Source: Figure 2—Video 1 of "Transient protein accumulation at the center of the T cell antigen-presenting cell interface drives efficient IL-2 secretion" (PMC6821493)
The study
The authors image primary mouse T cells as they are restimulated by antigen-presenting cells (APCs), and ask how the location of signalling adaptor proteins at the contact between the two cells relates to T cell activation.

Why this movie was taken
It is the reference example for the adaptor LAT under full stimulus, with no costimulation blockade. A 5C.C7 T cell receptor transgenic T cell, retrovirally transduced to express LAT-GFP, meets a CH27 B cell lymphoma APC loaded with 10 µM MCC peptide. Only the T cell carries GFP. Top: differential interference contrast (DIC) image. Bottom: matching top-down maximum projection of the 3D GFP fluorescence from spinning disk confocal microscopy, in rainbow-like false colour (intensity increasing from blue to red). Images were taken every 20 s at 37°C and are played at two acquired frames per second, so file frames repeat time points. No clock or scale bar is visible in the frames supplied.

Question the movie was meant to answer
How is LAT-GFP distributed in the T cell before, during and after contact with the APC, and does this change over time?

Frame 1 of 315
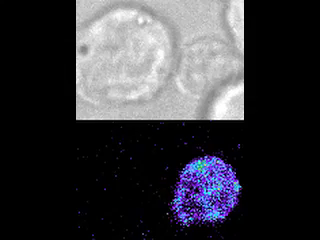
The 5C.C7 T cell carries receptors that recognise MCC peptide on MHC class II, and the larger, GFP-negative cell beside it is probably a CH27 B cell presenting that peptide. From other work, receptor engagement activates Lck and then ZAP-70, which phosphorylates LAT, a palmitoylated transmembrane adaptor found in the plasma membrane and in intracellular vesicles. Phosphorylated LAT recruits Grb2–SOS, Gads–SLP-76 and PLCγ1, assembling clusters that drive calcium and Ras signalling, while actin and the reoriented microtubule organising centre reshape the contact. The experiment asks where and when LAT concentrates as that contact forms, with CD28 costimulation left intact. LAT-GFP reports where the adaptor is, not whether it is phosphorylated.

The T cell does not yet look polarised toward this neighbour. It is rounded and close to the large cell, but no broad, flattened interface is evident. LAT-GFP is spread over the whole cell, with modest patches near its margins and centre, and the side facing the large cell is no brighter than the rest. The patches could be membrane folds or vesicle pools; the projection stacks both, and the signal is noisy. Other unlabelled cells crowd the T cell's far side, so its eventual partner is not certain from this frame.

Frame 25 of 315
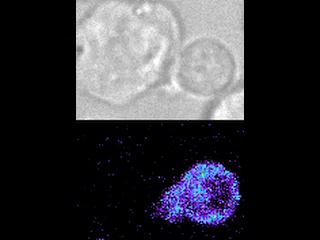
The T cell has begun engaging the large neighbour, the presumed CH27 cell, by pushing out a broad, tapered protrusion. Within a single acquisition step, so about 20 s, LAT-GFP fills an extension reaching beneath the lower flank of that cell or over it, while DIC shows the T cell body still round. That speed fits actin-driven membrane extension, probably the probing through which receptors first sample peptide–MHC; actin itself is not labelled here. A trailing uropod is less likely, given its direction.

The T cell interior is now asymmetric. A LAT-poor region, probably the nucleus, lies away from the neighbour, leaving LAT-bearing membrane and perhaps vesicles between it and the protrusion. LAT is no brighter in the protrusion than along the rest of the margin, so it seems carried along with the membrane rather than clustered by signalling. No broad, flat synapse is evident, and whether receptors have triggered cannot be told.

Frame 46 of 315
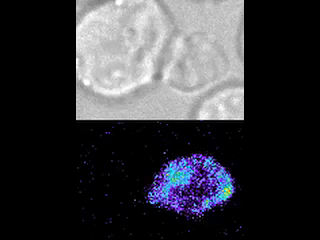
The T cell has turned its probing protrusion into a broad contact with the presumed CH27 cell, which supports the earlier reading that the extension was exploratory. Over the first acquisition step its whole front splays along that cell while the body stretches and tapers toward the rear in DIC; by the next, the front has partly drawn in and the body is more compact, still attached. Spreading then shortening within about 40 s fits actin-driven coupling, in which T cells first extend and then shorten a cell-wide lamella (PMC7921939), though neither actin nor signalling is reported here.

LAT-GFP, diffuse during spreading, now gathers in a broad patch between the interface and the LAT-poor nuclear region. Its depth could come from membrane in such a lamella, from interface membrane seen obliquely, or from LAT vesicles. The brightest LAT spot, however, has intensified at the extreme rear, where the body tapers. This is probably a uropod, which in this T cell–APC system marks the first two minutes of coupling (PMC4523178), although local contact with the unlabelled cell nearby is also possible. LAT is not yet chiefly at the synapse.

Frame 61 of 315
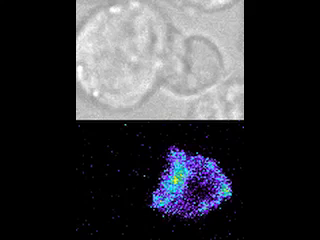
The T cell has consolidated a wide, flattened contact with the presumed CH27 cell, and LAT is now concentrated chiefly on that side. In one acquisition step, about 20 s, its front spreads again along the APC, reaching out at both edges, and the cleft between the cells in DIC largely closes. This is probably actin-driven spreading sustained by receptor signalling, so the earlier partial retraction was a brief pause.

LAT-GFP has drawn into a band across the T cell front, brightest near its middle, while the rear spot has dimmed but persists. The brightest part lies slightly behind the contact, against the probable nucleus, now a clearer LAT-poor region with a matching rounded outline in DIC. That position favours LAT vesicles near a reoriented microtubule organising centre, added to interface LAT, although tilted interface membrane could look similar in projection. Whether LAT moved from the rear spot to the front cannot be told.

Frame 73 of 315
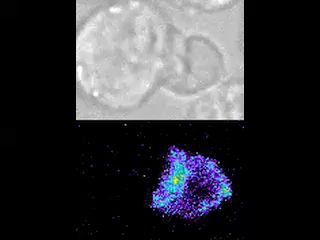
The T cell and its presumed CH27 partner show no biological change here. Cell outlines, the LAT-rich band across the T cell front, the LAT-poor probable nucleus and the rear spot all match down to their fine pattern. These frames almost certainly repeat one acquired time point, with only slight differences from video compression, so they cannot show that the contact or the LAT accumulation is stable.

The earlier reading therefore stands: the T cell has spread along the APC, and LAT is enriched on that side but not exclusively. Whether the bright central patch is a vesicle pool behind the interface or interface membrane seen at an angle remains open. The next acquired time point should help: a persistent patch set back from the contact would favour vesicles, whereas LAT tightening against the APC would favour recruitment or retention at the interface.

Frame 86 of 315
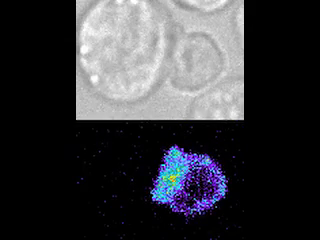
The T cell has become more polarised toward the presumed CH27 cell: LAT now fills a broad slab across its front, and the area of strong LAT signal there grows by about half, while the rear spot has faded and the rear margin has rounded up. This takes a single acquisition step; the later frames repeat that time point. Together these changes fit a T cell resorbing its tapered rear as the synapse takes over, but LAT fading behind and gaining in front could be independent, and the projection cannot trace LAT between them.

The brightest patch persists near the middle of the slab, set back from the leading edge. The LAT layer is too deep for one flat membrane seen edge-on, but that does not single out vesicles. In these T cells a transient actin-rich lamellum extends several micrometres into the cell from an undulating interface (PMC4523178), so folded or lamellal membrane could produce the depth, as could vesicles or a tilted interface. The probable nucleus is a clearer LAT-poor region behind it.

DIC outlines of both cells look more separate, yet LAT-bearing membrane still spans the gap and reaches the APC edge along the whole front. The cells are probably still coupled through thin membrane that DIC shows poorly, with the APC rounding or the focal plane differing.

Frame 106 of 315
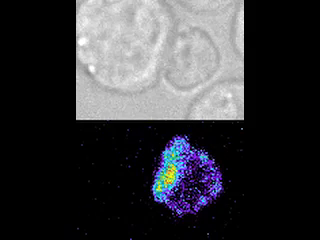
The T cell is building a brighter LAT accumulation at its front while staying coupled to the presumed CH27 cell. Over two acquisition steps, about 40 s, the diffuse slab narrows slightly and its bright core grows severalfold in area, the main change. The core first appears with a limb reaching back toward the probable nucleus, then turns to lie along the contact and reaches toward its lower edge. Meanwhile the front's upper corner lengthens into a blunt lobe along the APC's upper flank, so the edge is still spreading, probably through actin. DIC shows the cells closely apposed, so their apparent separation earlier was not detachment.

Growth of the core fits continued LAT delivery or retention as the synapse matures, probably through receptor signalling and actin- or microtubule-based transport, none of which is labelled. Weak LAT at the rear margin shows that enrichment is still incomplete.

The slight narrowing could reflect a lamellum shortening or a tilted interface turning edge-on. The core still lies slightly behind a dimmer leading rim, so a vesicle pool added to interface LAT also remains plausible.

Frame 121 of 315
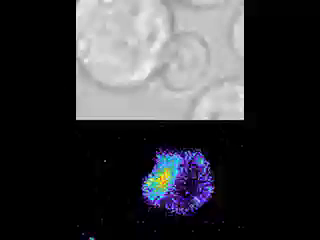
The T cell has pressed closer to the presumed CH27 cell and rebuilt a broad, deep LAT-rich front. The change occurs in one acquisition step after repeats of the earlier time point. The T cell body shifts toward the APC and rounds up, the cleft largely closes, and the tall protrusion at one edge withdraws while the opposite front corner pushes forward. This fits continued actin remodelling of an adherent contact, not a finished, static synapse.

LAT-GFP stays strongly enriched on the APC side. The LAT-rich front becomes shorter and deeper rather than narrowing further, yet its bright core keeps growing, so accumulation and shape are changing separately. A dimmer LAT zone is now deeper in front of the core and overlaps the APC outline; T cell membrane therefore probably reaches over or under the APC. The core lies close to the cell boundary in DIC, so its distance from the leading edge says little about vesicles. Heavy compression makes finer LAT detail unreliable.

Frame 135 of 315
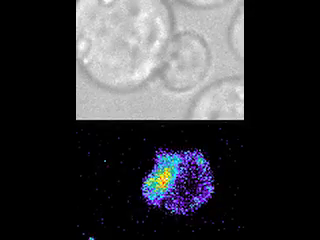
The T cell and the presumed CH27 cell show no new biological change. These frames repeat one acquired time point, and the picture only sharpens as compression eases, so they cannot show that the LAT accumulation is stable.

The clearer detail does support the last reading. LAT-GFP remains strongly enriched on the APC side, with a bright core grading into a dimmer front zone. The rest of the T cell carries only a weak LAT rim, with a faint patch at one rear corner, around the LAT-poor probable nucleus. The T cell's rear edge roughly matches between DIC and LAT-GFP, yet the front zone overlaps the APC outline. Poor alignment of the two images is therefore an unlikely full explanation, and T cell membrane probably extends over or under the APC.

The core falls close to the cell–cell boundary in DIC, so tilted or folded interface membrane could account for much of it. A vesicle pool just behind the interface remains possible.

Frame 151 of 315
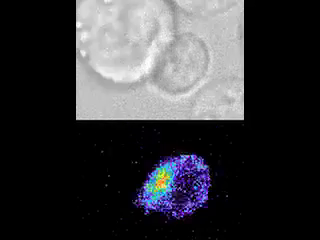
The T cell compacts and then flattens its front against the presumed CH27 cell while keeping LAT concentrated there. Two acquisition steps occur, about 40 s. In the first, the cleft in DIC closes, the T cell outline shrinks by about 7%, and the LAT-rich front shortens into a blunt bulge with its core just ahead of a clear LAT-poor nuclear region. In the second, the bulging front straightens into a slope along the APC, the protrusion at one edge withdraws, and a dim, tapering extension pushes out beneath the APC's lower flank; the core becomes slightly smaller. This edge turnover is probably actin-driven, and shows a contact still being remodelled. The DIC focus also shifts, so part of the apparent cleft closure may be optical.

The LAT core persists through these changes of shape, so LAT is probably being retained or resupplied centrally rather than simply following protruding membrane; the new extension carries little LAT. The flatter front follows the DIC interface more closely, with the core just inside it. Interface membrane plus nearby vesicles fits, but the projection cannot separate them.

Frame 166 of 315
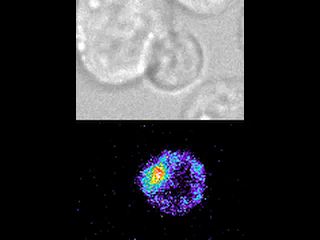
The T cell has pulled in its probing extension and rounded up against the presumed CH27 cell, while packing LAT into a slightly smaller, more intense core. This happens in a single acquisition step, about 20 s, after repeats of the earlier time point. The loss of the tapered edge extension fits a shift from actin-driven edge probing to a compact contact. DIC shows the cells still tightly apposed along a shorter, straighter boundary, so rounding is not detachment.

The LAT core now lies inside the T cell, between the DIC boundary and the LAT-poor probable nucleus, with a dimmer LAT zone ahead of it reaching the APC. A compact, central accumulation of this kind has three known candidates in T cell–APC couples: a signalling complex at the interface centre, a micrometre-deep membrane invagination thought to begin ending the signal (PMC7921939), or LAT vesicles brought up behind the contact (PMC5964120). Folded or tilted membrane also fits, and projection cannot choose among them. Brightening could reflect LAT delivery or simply compaction as the front narrows. Faint LAT persists around the rear rim, so enrichment remains incomplete.

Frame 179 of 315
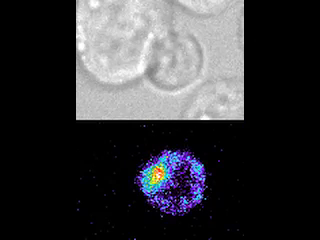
The T cell and the presumed CH27 cell show no biological change here. The tight boundary between them, the compact LAT core, the dimmer LAT zone ahead of it and the weak rear rim all match down to their fine speckle. Independent exposures would differ in noise, so these frames almost certainly repeat one acquired time point and cannot show that the compact LAT accumulation is stable.

The last reading therefore stands without added support: LAT is strongly enriched on the APC side, with its core between the contact and the LAT-poor probable nucleus. A vesicle pool behind the interface remains plausible, as does folded or tilted interface membrane. If the core stays compact at the next acquired time point while the T cell front changes shape, that would favour a LAT pool held in place over simple compaction of the front.

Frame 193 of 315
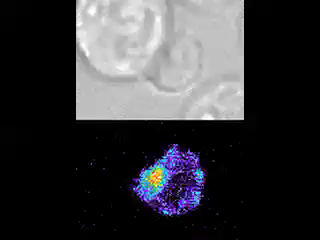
The T cell spreads again along the presumed CH27 cell while holding its LAT core in place. In a single acquisition step, about 20 s, its rounded outline becomes angular: one pointed extension rises along the APC's upper flank in LAT-GFP, and the opposite front corner tapers beneath its lower flank, visible in both DIC and LAT-GFP. Such fast edge extension is probably actin-driven, so the compact contact was a passing phase.

The core stays between the front and the LAT-poor probable nucleus, while the new extensions carry only dim LAT. This is the test I set earlier, and it modestly favours a LAT pool held in place, perhaps by the microtubule organising centre or by signalling complexes at the contact. The core is slightly shorter and rounder, however, and its peak weaker, so front compaction may have added to the earlier brightening. A small LAT spot is also more distinct on the rear rim, so enrichment at the front remains incomplete. DIC focus differs, so the APC's apparent shift over the T cell is uncertain.

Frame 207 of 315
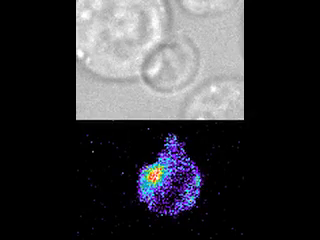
The T cell redistributes its edge activity: it withdraws the front corner beneath the presumed CH27 cell and rounds up there, while extending its opposite edge into a long, tapering protrusion along the APC's upper flank. This takes one acquisition step, about 20 s; the remaining frames repeat that time point. Simultaneous retraction and extension fits local actin remodelling within a maintained contact.

The LAT core barely moves as the front withdraws toward it, and the protrusion carries only dim LAT, further support for a pool held near the contact centre. Its peak brightens as the front compacts, as it did in the previous rounding, so geometry probably contributes as well as any new delivery.

The LAT outline now closely matches the sharp T cell front in DIC, with little overlap onto the APC. The core sits just inside that boundary, so interface membrane and vesicles immediately behind it both remain plausible. Weak LAT persists on the rear rim.

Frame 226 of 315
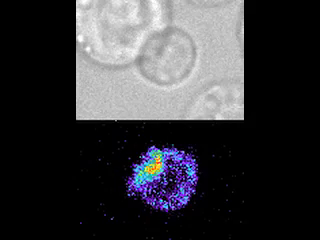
The T cell completes another rounding-and-spreading cycle against the presumed CH27 cell. In the first of two acquisition steps (about 40 s in all), it withdraws its long protrusion almost to a stub and rounds up, and the LAT core becomes larger and more intense. In the second, its front flattens along the APC and a dim corner pushes out toward the APC's lower flank. The cells stay tightly apposed in DIC as the pair shifts, so they are still adherent. Actin probably drives this edge turnover.

As the front spreads, the core dims and elongates into a band along the contact, with a limb reaching toward the upper edge. Intensity again rises with compaction and falls with spreading, so geometry probably explains much of it. I earlier favoured a pool held in place; LAT does stay frontal, but its core is evidently deformable. The band lies just inside the DIC boundary, against the LAT-poor probable nucleus, so interface membrane and nearby vesicles both remain possible. A weak rear rim persists.

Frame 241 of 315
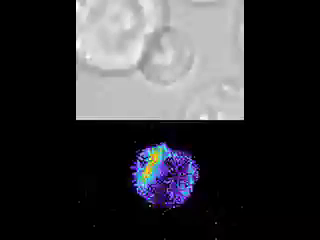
The T cell rounds out its front against the presumed CH27 cell and draws its LAT into a longer, more continuous band along the contact. This takes one acquisition step, about 20 s, after repeats of the earlier time point. The dim corner beneath the APC's lower flank withdraws, while the front fills out toward the APC's upper flank, probably through continued actin remodelling.

The LAT band now runs nearly parallel to the DIC boundary, just inside it, and reaches the upper edge. That alignment modestly favours LAT at or immediately behind the interface over one compact vesicle pool, though vesicles spread beneath the contact would look similar. Its peak does not clearly rise as the front rounds, so my link between compaction and brightness is not a strict rule; heavy compression limits this comparison. A dim LAT zone ahead of the band overlaps the APC outline, so T cell membrane probably extends over or under it. Weak rear LAT persists.

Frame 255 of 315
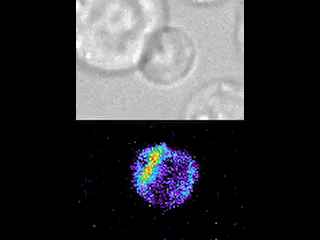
The T cell and the presumed CH27 cell show no new biological change. These frames repeat one acquired time point and only sharpen as compression eases, so they cannot show that the LAT band is stable.

The clearer detail supports the last reading. LAT-GFP forms a continuous band just inside the DIC boundary and nearly parallel to it, reaching the contact's upper edge. Small peaks within the band are close to pixel noise, so they are not evidence of separate signalling clusters. A dim LAT zone ahead of the band still overlaps the APC outline, while the rear edge of the T cell roughly matches in both images, so T cell membrane probably extends over or under the APC.

Behind the band, the LAT-poor probable nucleus is surrounded by weak LAT, with a faint patchy rear rim. Enrichment at the contact is therefore strong but incomplete. Interface membrane and vesicles immediately beneath it remain indistinguishable in projection.

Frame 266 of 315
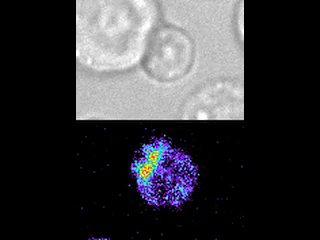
The T cell keeps its LAT band along the contact with the presumed CH27 cell while remodelling the membrane in front of it. In one acquisition step, about 20 s, its smooth front breaks into two dim lobes with a notch between them, and its edge rises along the APC's upper flank. The lobes overlap the APC outline, so they are probably actin-driven protrusions reaching over or under that cell. DIC shows the pair still tightly apposed, with a sharper boundary partly because the focus differs.

The LAT band now lies close to the DIC boundary and is less even, with a broad concentration toward the lower part of the contact and a smaller one above. Unlike the earlier pixel-scale peaks, the lower concentration spans many pixels, yet folded membrane, vesicles or signalling clusters could all produce it. The band's persistence beside changing lobes supports retention or resupply at the contact. The rear rim is fainter and patchier, but the projection cannot show whether its LAT moved forward.

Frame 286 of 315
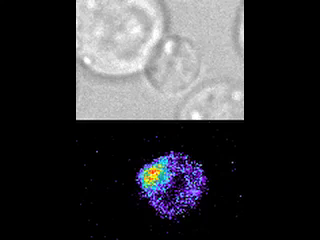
The T cell draws in its uneven front and gathers LAT from an elongated band into one compact, deep cap against the presumed CH27 cell. This takes two acquisition steps, about 40 s. First it withdraws the upper lobe, leaving a pointed corner over or under the APC, while the band keeps its two LAT concentrations, the lower one stronger. Next the front rounds into a blunt bulge and the two concentrations merge. DIC shows the pair shifting together, still apposed, so this is not detachment; retraction of the front is probably actin-driven.

The merger argues that those concentrations were not fixed, separate domains. The cap now extends back toward the LAT-poor probable nucleus, which weakens my case for LAT confined to a thin interface layer. Vesicles gathering behind the contact or membrane folding inward could deepen it, but so could an interface tilting as the T cell rolls. Its dim leading rim still overlaps the APC outline, and weak LAT persists around the rear.

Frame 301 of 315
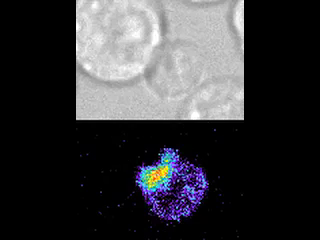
The T cell spreads along the presumed CH27 cell again, pushing a short, narrow lobe up the APC's upper flank and lengthening its compact LAT cap along the contact. This takes one acquisition step, about 20 s, after repeats of the earlier time point. The speed fits local actin-driven protrusion within a maintained contact. The DIC boundary stays closed, although a focus change makes the T cell faint.

The LAT accumulation lengthens without thinning, so the area of strong LAT signal grows by about a fifth even as the cell spreads. This is the opposite of simple dilution by spreading, and fits further delivery or retention at the contact, though a turn of the interface in projection could mimic it. LAT extends into the base of the lobe at intermediate intensity. Earlier protrusions mostly carried dim LAT, so my contrast between a LAT-rich core and LAT-poor extensions is not a general rule. The lobe could be drawing contact-associated LAT with it, or could be folded membrane.

The depth of the cap therefore outlasts its compact outline, but vesicles, inward-folded membrane and tilt all still explain it. Weak, patchy LAT persists at the rear, so enrichment stays strong but incomplete.

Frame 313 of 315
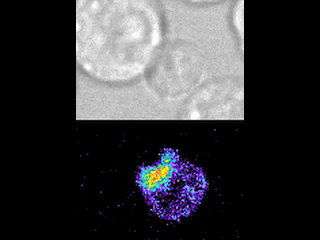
The T cell and the presumed CH27 cell show no biological change. LAT-GFP matches down to its fine speckle in the contact band, the lobe and the weak rear rim, so these frames repeat one acquired time point and cannot show that this arrangement is stable.

The movie therefore ends with the T cell still attached and LAT still strongly enriched toward the APC. Across the whole record, LAT went from diffuse to concentrated at the front as the contact formed, and stayed there while the cell edge repeatedly spread and withdrew. That persistence fits continued retention or resupply at the contact, probably through receptor signalling and the cytoskeleton, neither of which is reported here. Interface membrane and vesicles just beneath it remain unresolved in projection, and one cell cannot show how typical this is or what costimulation contributes.

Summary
The 5C.C7 T cell recognises MCC peptide on MHC class II. From other work, the triggered receptor activates Lck and ZAP-70, which phosphorylate LAT into a scaffold for calcium and Ras signalling. This movie reports only where LAT is.

The record holds 21 acquired time points over 400 s. At the start, the T cell is rounded, with LAT diffuse and patchy. By 20 s it extends a protrusion toward the presumed CH27 APC, and by 40–60 s it has elongated into a broad contact, with LAT gathering in front of the LAT-poor probable nucleus and a bright spot at its tapered rear. By 80–100 s LAT is concentrated mainly on the APC side and the rear spot fades. Accumulation at the front keeps growing until about 140–160 s.

From then to the end, the cells stay coupled while the T cell edge repeatedly spreads and withdraws, probably through actin. LAT changes between compact core (about 220 s), band (about 320 s) and deeper cap (about 380 s), but stays frontal. The strong signal dips modestly after 160 s and is back near its peak at 400 s. That persistence fits retention or resupply at the contact, probably through receptor signalling and the cytoskeleton.

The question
The movie answers the question partly. Before a clear contact, LAT is spread over the T cell without bias toward the APC (frame 1), though this is one time point and the cells are already close. During contact, LAT becomes strongly but incompletely enriched on the APC side (frames 61, 86 and 106). It remains so as a core (frame 166), a band (frame 241) and a deeper, elongated accumulation with an LAT-bearing lobe (frame 313), with weak LAT around the rear. So the distribution does change over time: the build-up takes about the first 140–160 s, and later changes are mostly of shape. No detachment occurs, so "after contact" is not tested. The projection cannot separate a central interface complex, folded or invaginated membrane, lamellal membrane and vesicles, and one cell cannot show the effect of costimulation.

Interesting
1. The T cell alternates spreading and rounding while LAT stays frontal (frames 151–226, 266–301). LAT retention may be partly independent of edge dynamics. I am confident of the cycling, less so of the independence. Image LAT-GFP with an F-actin reporter, and inhibit Arp2/3 after contact forms.

2. The depth of the LAT accumulation varies (frames 166, 241, 286, 313), from about 15 to 26% of the cell's diameter after 140 s. In the paper's LAT V3-GFP cell under costimulation blockade the band stays at about 16–21%, so the projection can show a steadily thin layer, although the construct and conditions differ. Vesicles near the microtubule organising centre, a central invagination (PMC7921939) or a tilting interface could explain the deeper phases. Folding is realistic: the paper's electron tomogram of another LAT-GFP T cell shows T cell and APC membranes deeply interdigitated. My confidence in any one cause is low. Re-slice the original 3D stacks along the interface, and add vesicle, plasma membrane and centrosome markers.

3. A rear LAT spot is brightest early in contact, at the tip of the elongated cell, then fades as the front gains LAT (frames 46–86). It is probably a uropod, which in this system marks the first two minutes of coupling (PMC4523178), but contact with another cell is possible. The fading is clear, while transfer of its LAT to the front is speculative. Photoconvert rear LAT and follow it, alongside a membrane marker.

